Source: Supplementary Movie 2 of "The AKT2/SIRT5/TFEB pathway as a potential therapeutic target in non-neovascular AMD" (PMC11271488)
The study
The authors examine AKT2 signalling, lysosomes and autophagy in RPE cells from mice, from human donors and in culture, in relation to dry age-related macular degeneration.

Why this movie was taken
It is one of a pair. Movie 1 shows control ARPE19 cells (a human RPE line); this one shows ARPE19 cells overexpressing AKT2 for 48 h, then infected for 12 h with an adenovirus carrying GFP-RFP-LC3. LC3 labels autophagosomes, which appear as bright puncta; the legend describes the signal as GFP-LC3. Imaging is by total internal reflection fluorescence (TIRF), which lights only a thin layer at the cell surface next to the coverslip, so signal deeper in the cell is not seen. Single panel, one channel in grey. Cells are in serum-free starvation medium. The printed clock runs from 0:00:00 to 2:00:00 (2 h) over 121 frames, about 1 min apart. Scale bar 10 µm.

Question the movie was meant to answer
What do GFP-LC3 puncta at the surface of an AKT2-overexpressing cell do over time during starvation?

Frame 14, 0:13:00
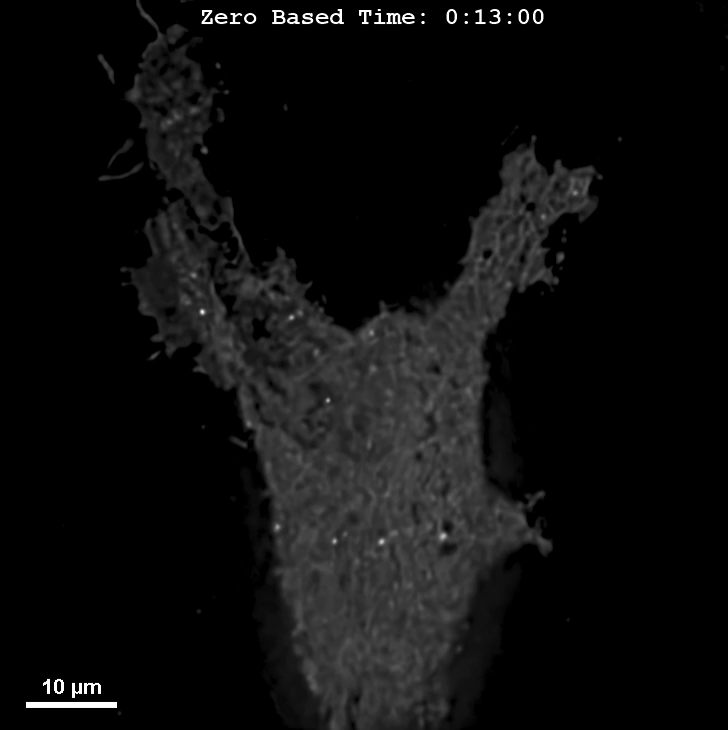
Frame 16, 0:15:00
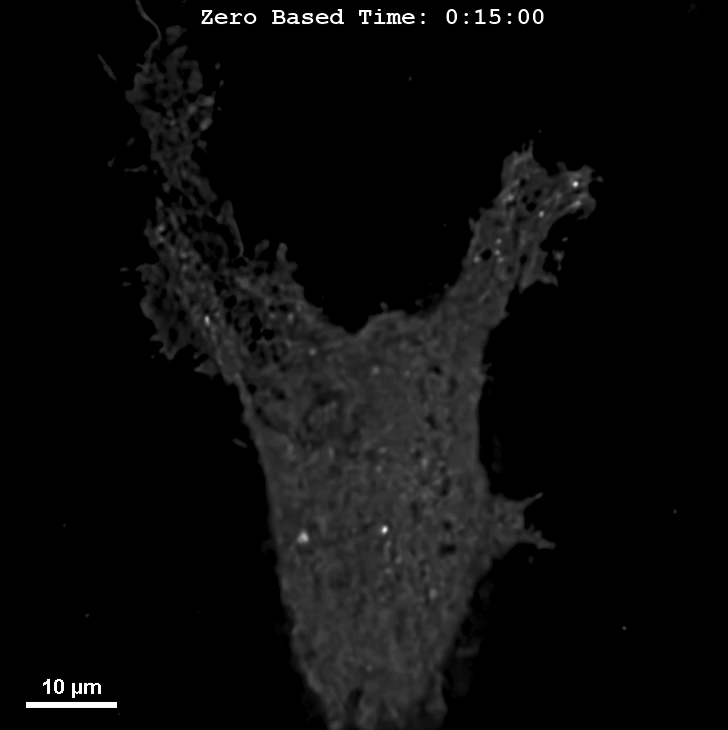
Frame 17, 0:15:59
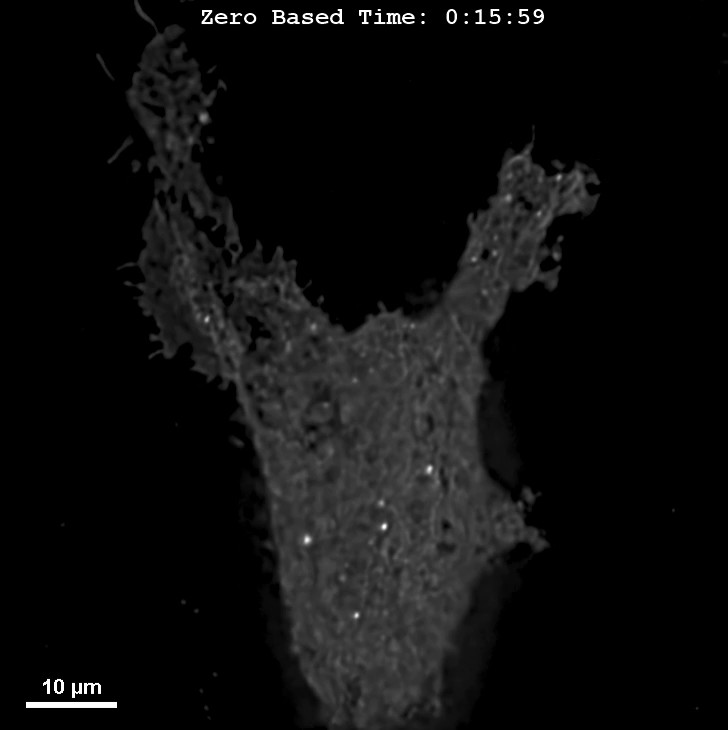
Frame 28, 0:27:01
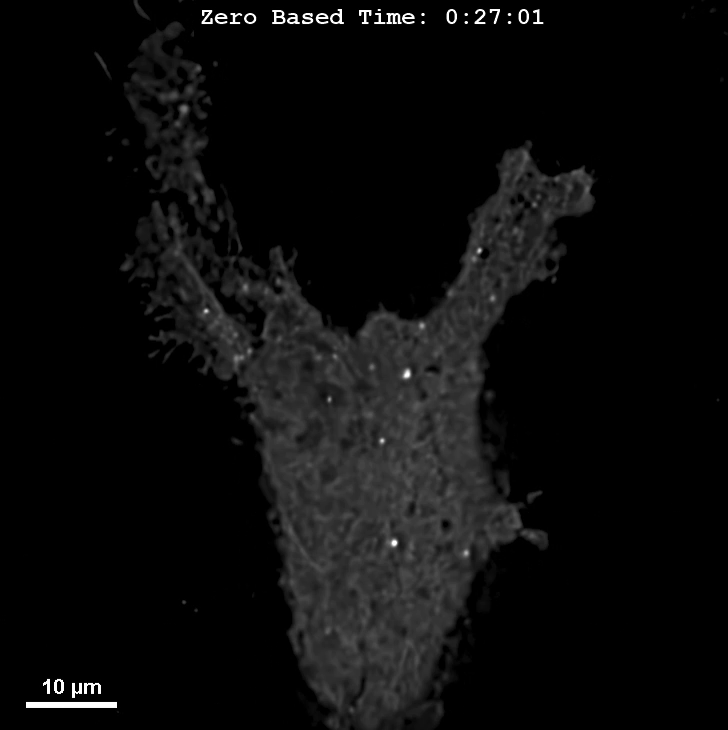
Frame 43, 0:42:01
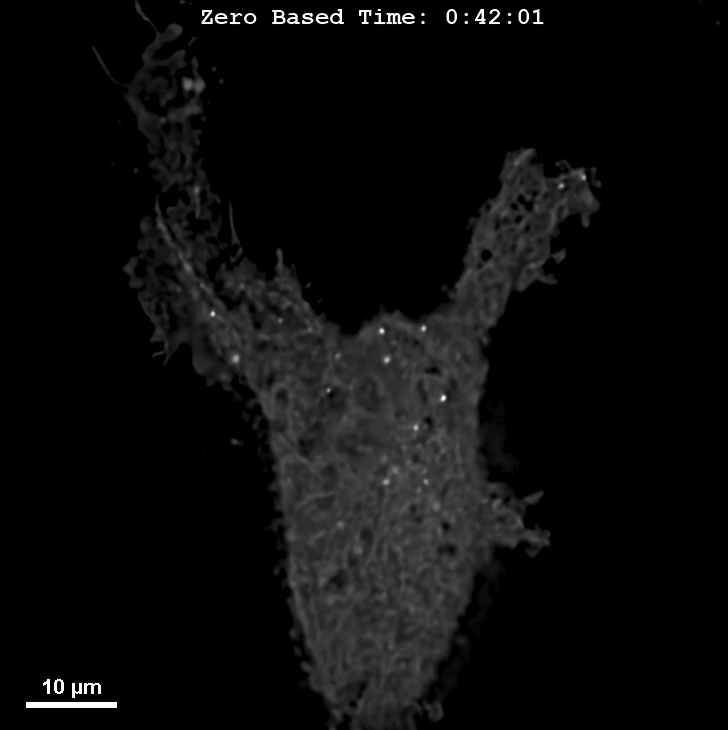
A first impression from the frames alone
Two long-lived puncta sit inside dark pits, a shared bright-in-dark arrangement. Frames: a small sharp punctum stays within a dark hollow for most of the movie, fading and returning in place. Late on, a second punctum sits within a separate mid-body pit with the same geometry. Equally bright puncta elsewhere lack a dark surround, so a processing halo is unlikely. Known: GFP is quenched in acid, so a punctum inside a normal acidic lysosome should fade. Inference: possibilities are LC3 inside a non-acidic vacuole or amphisome, an LC3 patch on the vacuole surface, or an aggregate pressed against an organelle. A vesicle held for well over an hour without losing GFP is unusual for a maturing autophagosome.

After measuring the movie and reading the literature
One glowing speck lingers in a dark hollow
In one starved retinal cell, a very small GFP-LC3 speck lies in a dark hollow, left where a gap in the cell closed, in most frames of a two-hour movie, while a second speck sits at another dark pit for only the last eight minutes.

The tests that would settle the mechanism (depth, membrane or fluid dye, the RFP channel, lipidation-dead LC3) cannot be run on this movie. What can be checked is whether two LC3 spots really live inside dark pits. One of two does, in one cell.

At the start a black gap separates the long arm from the body. It closes within minutes: black pixels in that patch fall from 46% to almost none by about frame 14. A small bright dot appears at the edge of the last black remnant and a dot is then found there in 100 of 113 frames. In 86 of those 100 its ring is darker than that of 95% of other puncta. Brightness-matched puncta have no dark ring, so a processing halo does not explain it. No other tile in this cell or the control cell comes close in persistence. The dot is also narrower than ordinary puncta, even when those are placed in dark sites.

Several measurements cut the claim back. In frames 55-67 only 3 of 13 frames are dark-ringed. Dot and hollow shift together across the whole movie, but within shorter stretches this is weak or absent. The later hollow is mostly grey, not black. With one frame a minute, a single object is likely but not proven.

The second pit is old but its dot is steady only in the last nine frames, on the rim. Flank puncta in general avoid pit interiors (8 seen, 25 expected). There is no shared arrangement.

The proposed meaning is untested. Long dwell is not special, since spots without a dark ring remain 45-59 frames. Lasting GFP does not prove a neutral compartment: EGFP still glows at pH 6.0-6.5, and a dot by a hollow need not be inside it. My preferred reading (40%) is a pocket left by gap closure, lifted from the glass, with a small particle at or under it. An ordinary autophagosome or LC3/p62 aggregate in thin cytoplasm (30%) and an LC3-bearing vacuole (25%) remain open.

The paper counts spots and does not describe this. It says autophagosomes fuse with the plasma membrane; one lingering spot neither supports nor refutes that. Nearest opened papers describe LC3 held on p62 aggregates and on non-acidic vacuoles. What is left as new is one spot in one cell: a small curiosity.

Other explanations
1. LC3 on or in a vacuole, macropinosome or amphisome, including CASM (about 25%). For: bright dot in a cytosol-excluding space; slow co-movement; gap closure could enclose fluid; grey rather than black hollow. Against: no round stable outline, no LC3 rim seen. The acid-quenching argument is weak: EGFP pKa is 5.9 and it still glows at pH 6.0-6.5. Untested.
2. An ordinary autophagosome, or LC3 on a p62 aggregate, in thin cytoplasm (about 30%). For: spots with no dark ring remain 45-59 frames, so dwell is not special; it left the dark zone in frames 55-67; LC3-I collects on p62 aggregates when autophagy is impaired and p62 is raised in Akt2 KI RPE. Against: narrower than others; slow shift with the hollow. Untested.
3. Several puncta visiting one hollow: cuts across all of these, about 25% that P1 is not a single object. For: weak stretches at 15-28 and the ring change at 55-67. Against: never two at once at the stricter threshold.
4. Sharpening halo, hot pixel or stuck debris (under 5%). Against: matched puncta show no dip, dark zone exceeds 1 µm, P1 moves, the P2 pit exists empty. Processing is evident in the texture and may deepen the dark rim.
5. P2: chance docking at a pit, one 9-frame event; most likely.

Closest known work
Nearest, opened in passages: PMC6625982, LC3-I held on p62 aggregates in autophagy-impaired cells. Same: LC3 spots that need not be maturing autophagosomes. Differs: knockout HeLa cells, no TIRF, no tracked spot in a hollow. PMC11731705 (passages): GFP-LC3 recruited to bacteria-containing vacuoles over hours, LC3-positive ones not LysoTracker-positive; same theme of lasting GFP-LC3 on a non-acidic vacuole, different cells and cause. PMC11361636 (passages): CASM review, no matching dot-in-pit in passages read. PMC4207750 (passages): EGFP persists at pH 6.0-6.5. PMC4285862 (passages): TIRF depth. Not opened, abstracts only: PMC3901117 (LC3-associated phagocytosis), PMC12712889 (tetherin-held exosomes), PMC7178086 (secretory autophagy). Left as new: only the sight of one small LC3-channel spot lingering in a closing-gap hollow.

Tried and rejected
First nearest-neighbour tracker locked onto another spot after frame 55; replaced and checked by eye. First co-movement test let the spot brighten its own ring; rerun masked, which weakened it to slow co-movement. In that rerun 10 of the other 11 long tracks with enough cell around them are not darker than their shuffles; one control track is marginal (p 0.046). Random-position ring null failed (NaN), not used. Stage drift: flank registration wanders a few pixels, pits shift at most about 4 px in 2 h. Dark surround as cause of the narrow width: not supported by synthetic insertion. General bright-in-dark rule: puncta avoid pits. Ten searches, no direct match.

